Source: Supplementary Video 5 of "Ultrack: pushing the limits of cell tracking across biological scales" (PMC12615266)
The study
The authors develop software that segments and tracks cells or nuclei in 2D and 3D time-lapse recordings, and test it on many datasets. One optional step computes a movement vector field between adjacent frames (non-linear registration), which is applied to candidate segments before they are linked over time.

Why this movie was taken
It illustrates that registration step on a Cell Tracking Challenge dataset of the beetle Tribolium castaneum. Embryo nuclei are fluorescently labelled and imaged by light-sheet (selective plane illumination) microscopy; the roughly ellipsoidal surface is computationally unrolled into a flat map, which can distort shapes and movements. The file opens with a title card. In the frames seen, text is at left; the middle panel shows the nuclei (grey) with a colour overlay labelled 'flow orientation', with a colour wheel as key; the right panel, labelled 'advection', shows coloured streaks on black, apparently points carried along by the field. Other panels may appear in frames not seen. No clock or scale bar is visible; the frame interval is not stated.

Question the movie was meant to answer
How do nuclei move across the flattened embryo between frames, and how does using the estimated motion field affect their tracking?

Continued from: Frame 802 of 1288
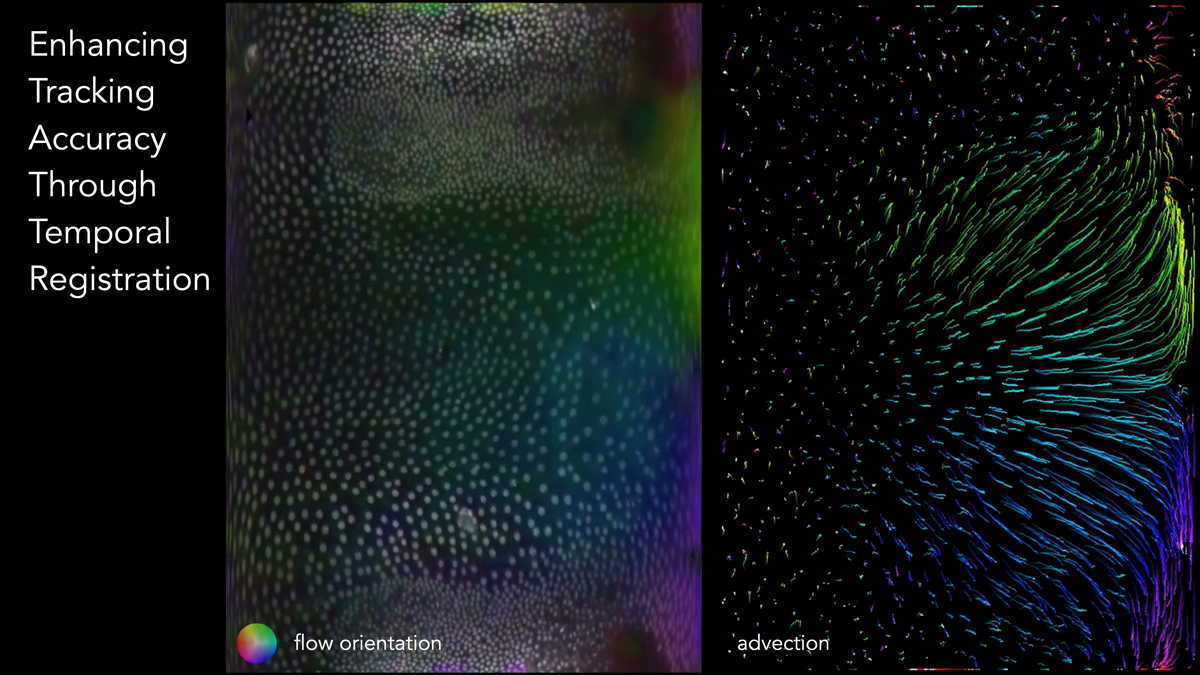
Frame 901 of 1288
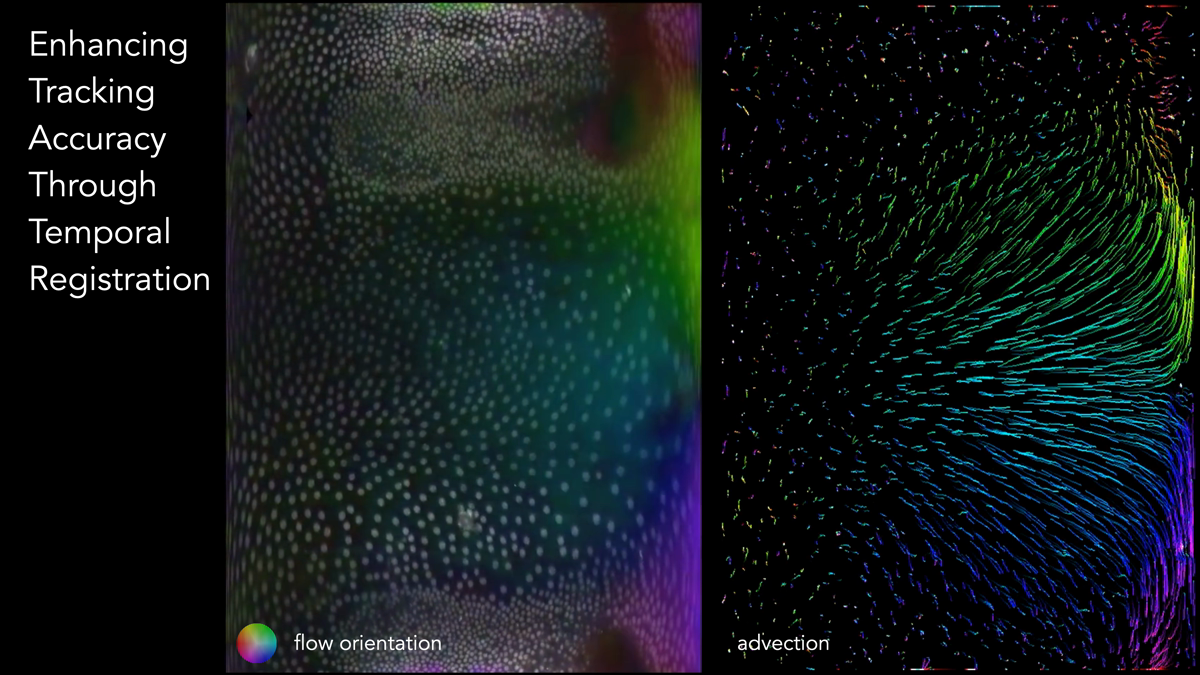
The embryo keeps drawing its sparse sheet over the fast pole, which is stretching the tissue it pulls. The bright speck advances by about two nuclear spacings and veers away from the midline with the fanning trails, and the whole sheet quickens slightly, while tissue near the slow pole stays almost still. Nuclei between slow and fast tissue spread farther apart, and just inside the pole the mean spacing has grown to about twice what it was when the flow began. With no visible division wave, flattening and sliding probably enlarge the covered area, as expected of serosa.

The nuclei-poor patch extends farther into the more visible crowded flank, leaving a sharper posterior-side border. A second patch indents the other flank; if the cut edges join, the two sit roughly symmetrically about the germ rudiment's midline. This makes random signal loss less likely and favours posterior infolding, although inward movement itself is not seen. Backward codes now persist around much of the first patch, so my earlier view that they are unreliable applies mainly to its dim centre.

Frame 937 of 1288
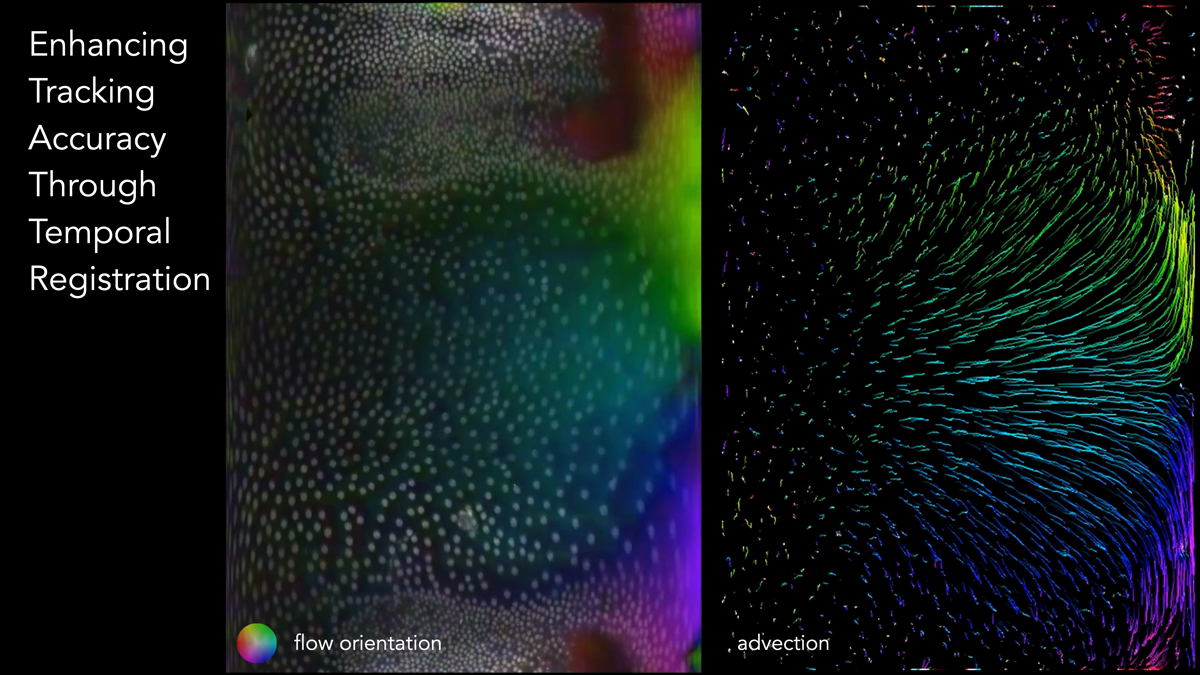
The sparse sheet begins to speed up over the fast pole. Along the axis, nuclei advance by about a fifth of their spacing per time point at first and by about a third at the end, and the poleward code brightens with them. Tissue at the slow pole and beside the crowded flank does not quicken, so this is a real regional acceleration rather than a change in sampling. The bright speck, now close to the rim, moves on by a little under one nuclear spacing, and nuclei ahead of it still fan to either side. I see no division wave, so the sheet still seems to cover more area by stretching and sliding.

The crowded tissue's posterior border changes too. The nuclei-poor patch extends by roughly one to two of the small nuclear spacings away from the pole, and its backward code, after flickering early on, holds through the later moments; the second patch takes on a similar code. I earlier read these patches mainly as tissue sinking inward, but they could equally be a fold of sparse, stretched cells advancing over the germ rudiment. In *Tribolium*, the dorsal lip of the posterior amniotic fold passes over the posterior pole while involuting and then moves anteriorly over the ventral face (PMC6794076), so covering and infolding may be parts of one process. A surface map cannot separate them, and few nuclei there anchor the motion estimate.

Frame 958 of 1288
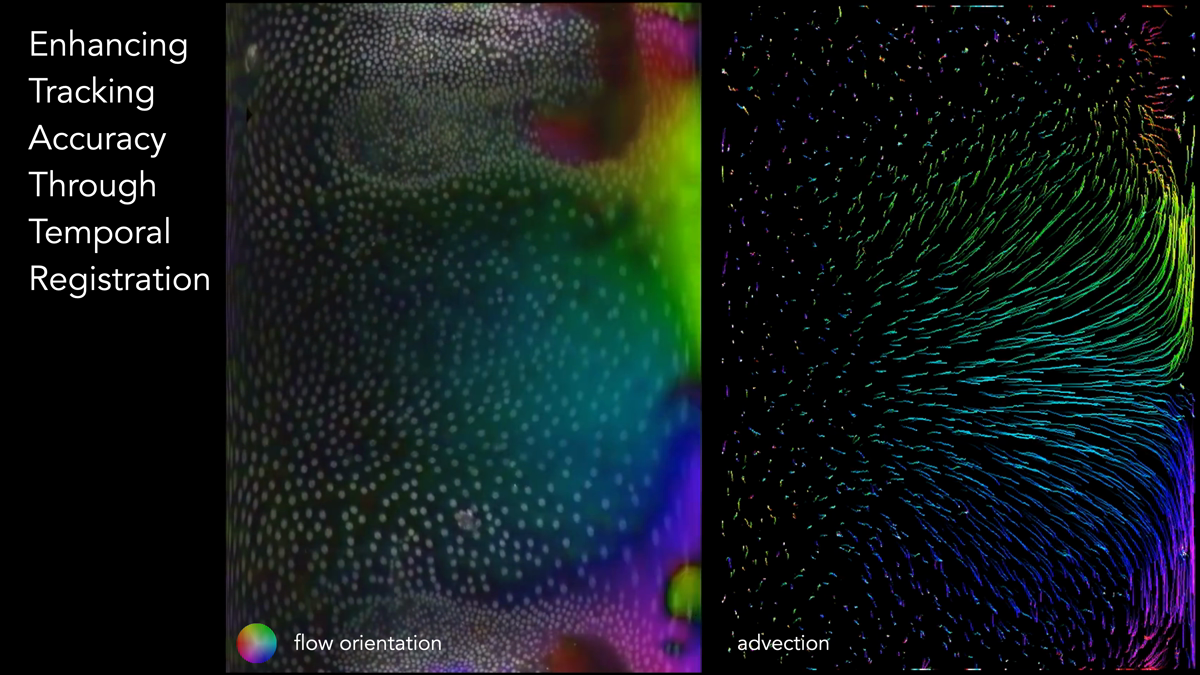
The sparse sheet is in the middle of a burst. Axial nuclei now cover about two-fifths of their spacing per time point, roughly twice their pace before the acceleration began, and the poleward code brightens in step. The whole fan takes part, from well upstream to the rim, with no visible division wave, as if resistance to the sliding sheet had fallen or the pull on it had risen; the frames cannot say which.

The crowded tissue is meanwhile being covered, or is folding inward, faster at its sides than at its middle. The nuclei-poor patch at its posterior border grows a rounded lobe away from the pole by roughly three small nuclear spacings, while the border nearer the tissue's presumed midline hardly moves. The patch in the other flank advances the same way. If the cut edges join, these are two arms of a horseshoe. In *Tribolium* the edges of the posterior amniotic fold do spread anteriorly this way (PMC6794076). The backward code holds through most of the lobe's advance, opposite to the poleward stream, which fits a fold moving over the germ rudiment, though infolding is not excluded.

Small reversed-code spots at the pole rim mostly move or vanish while nearby trails keep their direction. They are probably motion-estimate errors where nuclei are dim, stretched and moving fast, so registration could mislead linking there.

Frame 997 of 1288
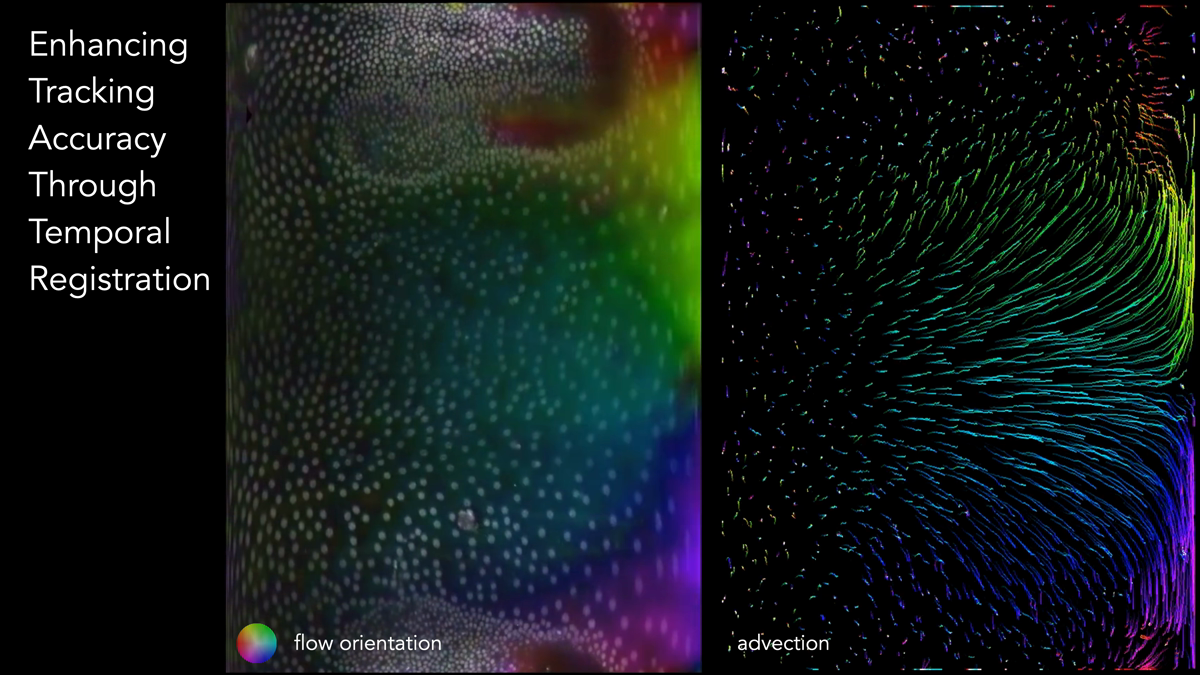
The burst peaks early in this interval and then fades, with axial nuclei slowing to about half their top speed by its end. The motion code over the band dims in step with the nuclei, so its brightness does report speed. Beside the more visible flank, nuclei that had been moving little now turn toward that flank and back from the pole, as expected if sparse, serosa-like cells have started to close over the germ rudiment.

The lateral arms of the fold-like border keep outpacing the middle. In the more visible flank, the nuclei-poor lobe lengthens away from the pole by about four or five small nuclear spacings, mostly later in the interval and so just after the sheet's peak speed, and it narrows. The crowded tissue's blunt end nearer the presumed midline hardly retreats, and the lobe in the other flank advances too. This strengthens the horseshoe reading, although infolding would look similar from the surface.

Beside the other flank, close to the pole, larger, well-spaced nuclei replace the small, crowded ones, so the sparse sheet also gains ground sideways as the rudiment's edge draws away. I see no division wave. The reversed-code spot at the rim shrinks and vanishes, supporting an estimation error.

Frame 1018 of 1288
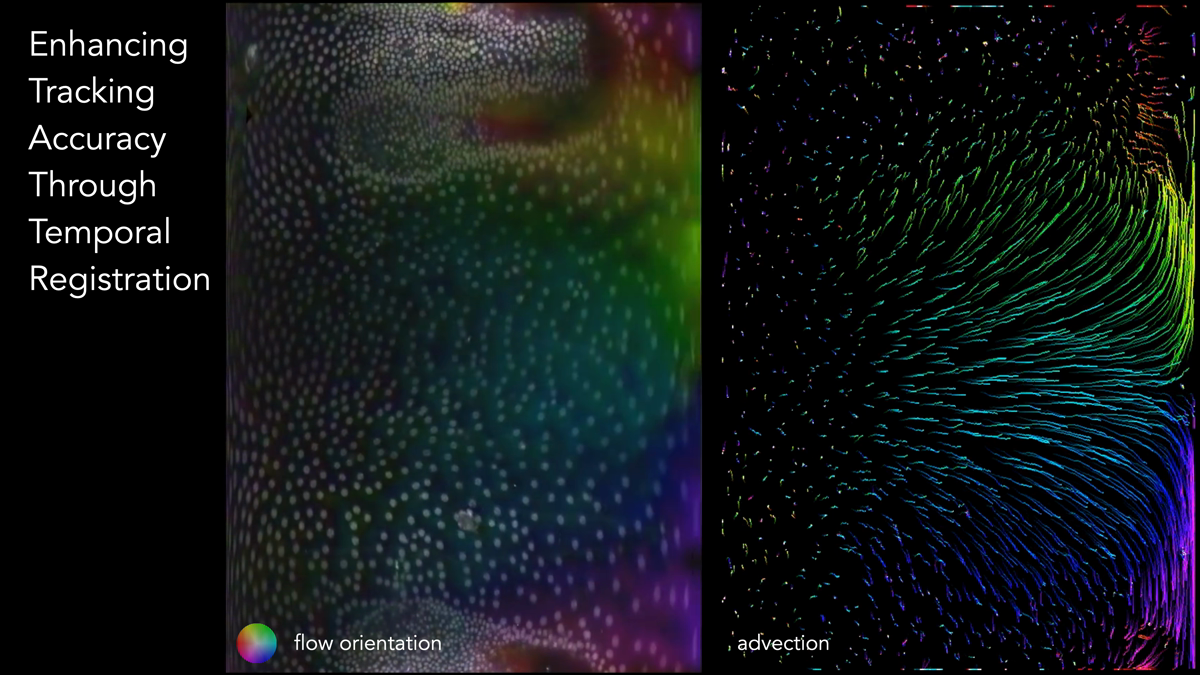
The poleward flow keeps easing after its burst, and the fold-like border slows with it while still advancing. Axial nuclei lose about another quarter of their speed and shift by less than one spacing over the interval, and the motion code dims over the axial band and then at the pole rim, where it had been strongest. The trails still look long because they also hold the recent fast motion. I see no division wave.

The nuclei-poor lobe in the more visible flank lengthens away from the pole by about two small nuclear spacings, less than before, and the other flank's lobe follows, while the blunt end between the arms barely retreats. Larger, well-spaced nuclei stand out more clearly between that blunt end and the pole, and nuclei along the lobe's axis-facing side keep moving toward the flank and back from the pole. They are probably serosal cells following the fold's edge, which favours covering over simple infolding. Because fold and sheet sped up and slowed close together, they are probably mechanically coupled, with the fold lagging slightly.

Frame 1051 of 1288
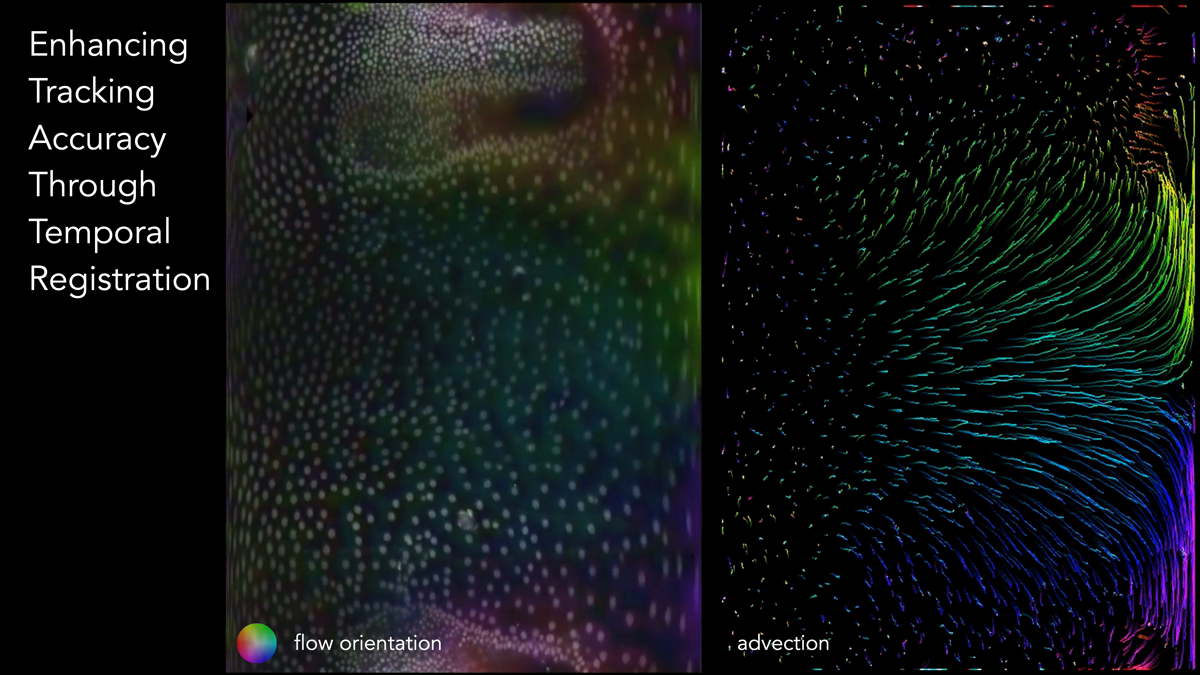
The embryo's poleward flow eases further, and motion around the fold-like border slows too. Axial nuclei drop to roughly half their pace at the start of the interval, less than a tenth of their spacing per time point, and the motion code dims over the axial band, the pole rim and the nuclei-poor lobe. A second bright speck, in sparse tissue well upstream of where the first left toward the rim, brightens during the interval and barely shifts; it may be a dying cell, but that is a guess. I see no division wave.

The lobe's tip gains little ground, but the lobe appears to narrow as the band of nuclei along its axis-facing side becomes clearer, and nuclei there still move toward the flank and back from the pole. In the other flank, the crowded edge still draws away from the axis, leaving larger, well-spaced nuclei beside it. The fold's rim is therefore probably still closing sideways over the rudiment, though a fading overlay also helps to reveal those nuclei. Tissue closing at the rim now moves about as fast as the sheet that feeds it, so shared tension could be slowing both.

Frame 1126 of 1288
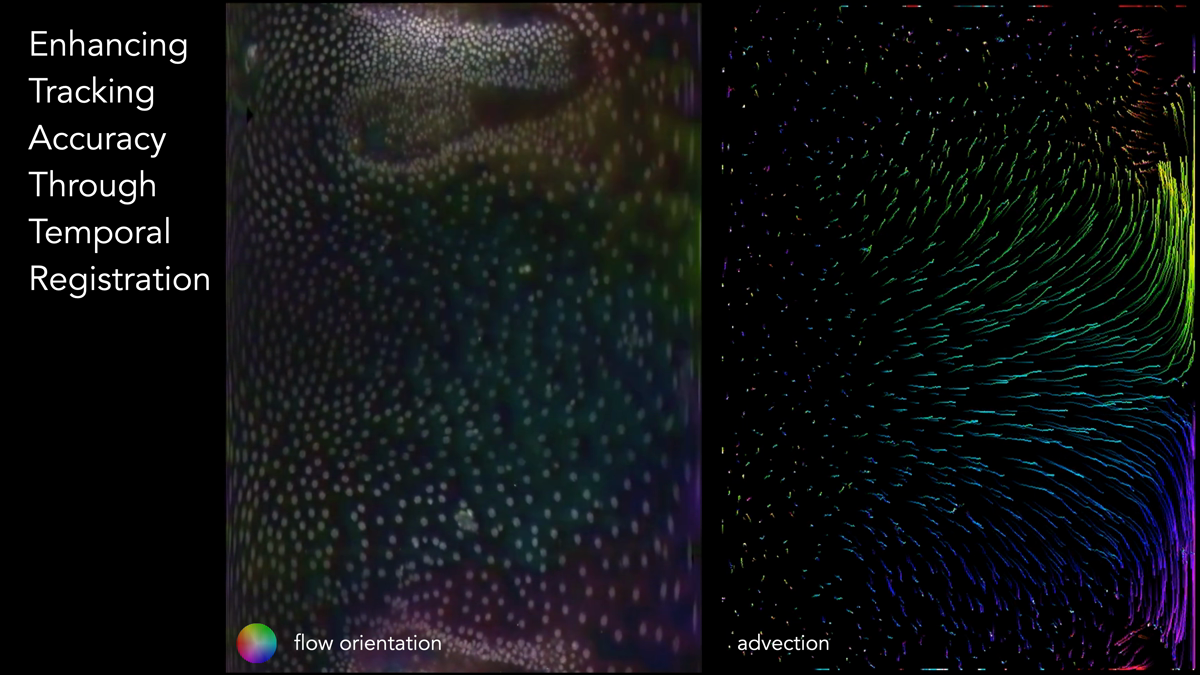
The poleward glide keeps slowing, to about a tenth of its peak, while the fold-like border keeps reshaping the crowded tissue. Axial nuclei still creep poleward, by less than one spacing over the whole interval, as does the second bright speck, and the motion code dims with them. Nuclei beside the more visible flank move at a similar or higher pace, toward that flank and back from the pole, so closure now contributes as much of the movement as the glide does. I see no division wave.

In the more visible flank, a continuous curved row of nuclei now stands out, running from the pole side around a rounded patch at the end of the crowded tissue nearer the slow pole. Nuclei inside that patch grow dimmer and harder to resolve, so it probably lies deeper, as expected if a head lobe is sinking while a fold rim closes around it; the fading overlay explains only some of the sharper rim. In the other flank, the crowded edge draws farther from the axis.

A patch of altered motion codes between this rim and the pole appears for a single time point and vanishes without matching nuclear movement, so it is probably a registration error.

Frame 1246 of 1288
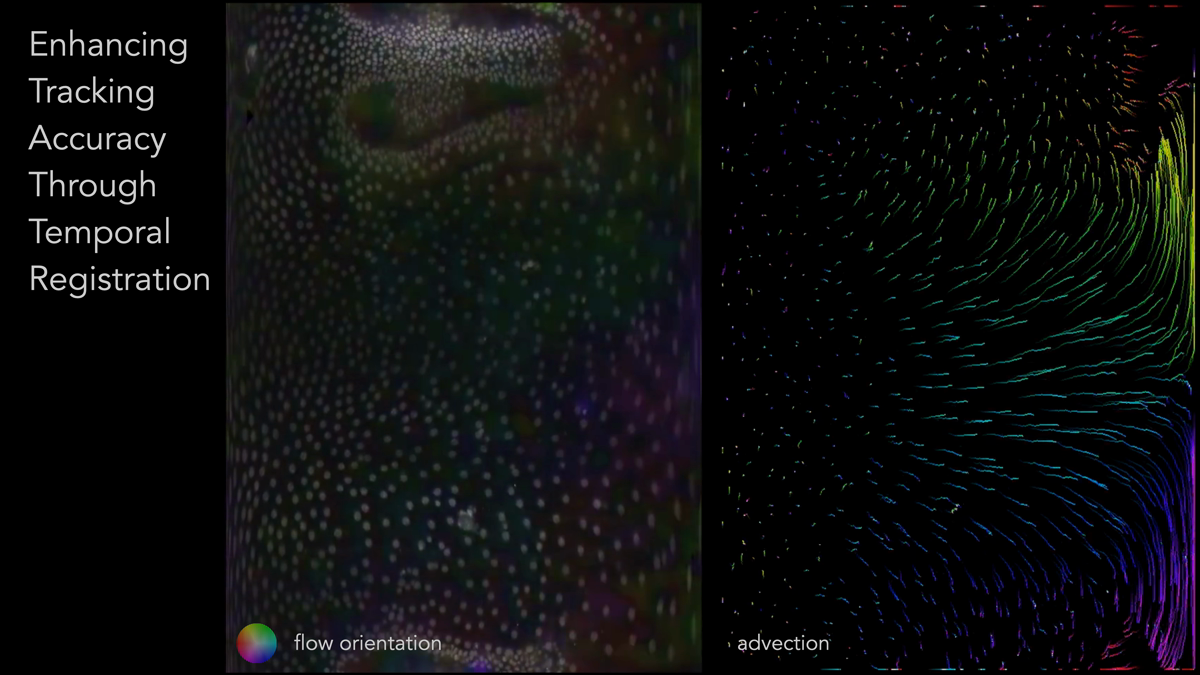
The poleward glide dies away almost completely, while the fold-like border keeps reshaping the embryo. The second bright speck barely moves and axial nuclei slow to a small fraction of a spacing per time point, but near the pole, sparse nuclei beside the more visible flank still drift toward it and back from the pole. Trails over much of the sheet had been shortening well before the closing fade, so they keep only recent motion and confirm the slowdown.

In the more visible flank, the rounded patch of dim nuclei opens into a dark pit, linked to the nuclei-poor lobe by a narrow dark channel along the inside of the rim, while the crowded tissue draws away from the axis and the curved rim persists. This fits germ rudiment sinking beneath a closing rim, probably the head lobe, but lost signal at depth would look similar. The other flank's edge also retreats.

Late on, the code for motion toward that other flank spreads across much of the pole-side sheet. Nuclei there shift the same way by roughly a tenth of their spacing over the last few time points while slow-pole nuclei stay still, so this is probably a small real sideways drift, too brief to call a new phase. No tracking comparison has appeared, so the benefit remains untested here.

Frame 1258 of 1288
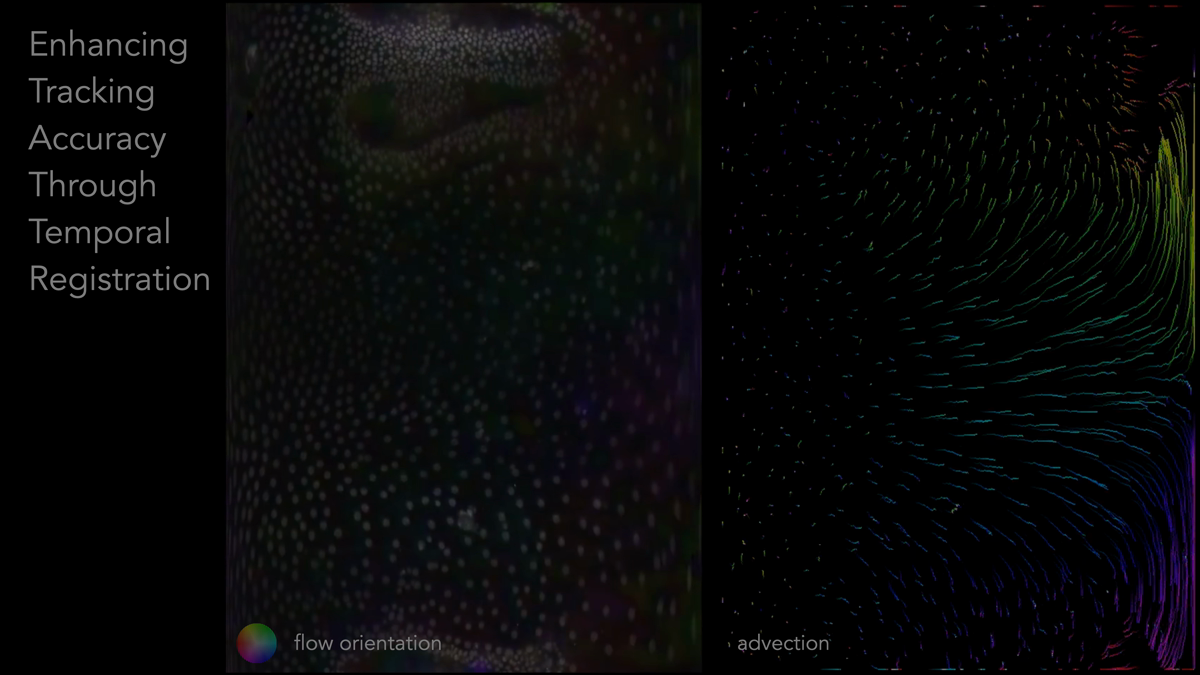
The embryo shows no further development here: every nucleus, the dark pit, the curved rim and the bright cluster keep their places, and the advection trails keep their shape while nuclei, trails and text dim together. This is probably the last time point held during the closing fade, so the stillness is not evidence that the tissue has stopped, nor the dimming that its motion has slowed.

The held trails still record recent sheet behaviour: tissue moved poleward along the axis and diverged to both sides, while tissue near the slow pole moved little. That fits serosa sliding and stretching around the posterior pole as attached neighbours, though identities remain inferred.

The sideways code I noted over the pole-side sheet belongs to this held view, so its persistence adds no support for real movement. Tracking benefit remains untested.

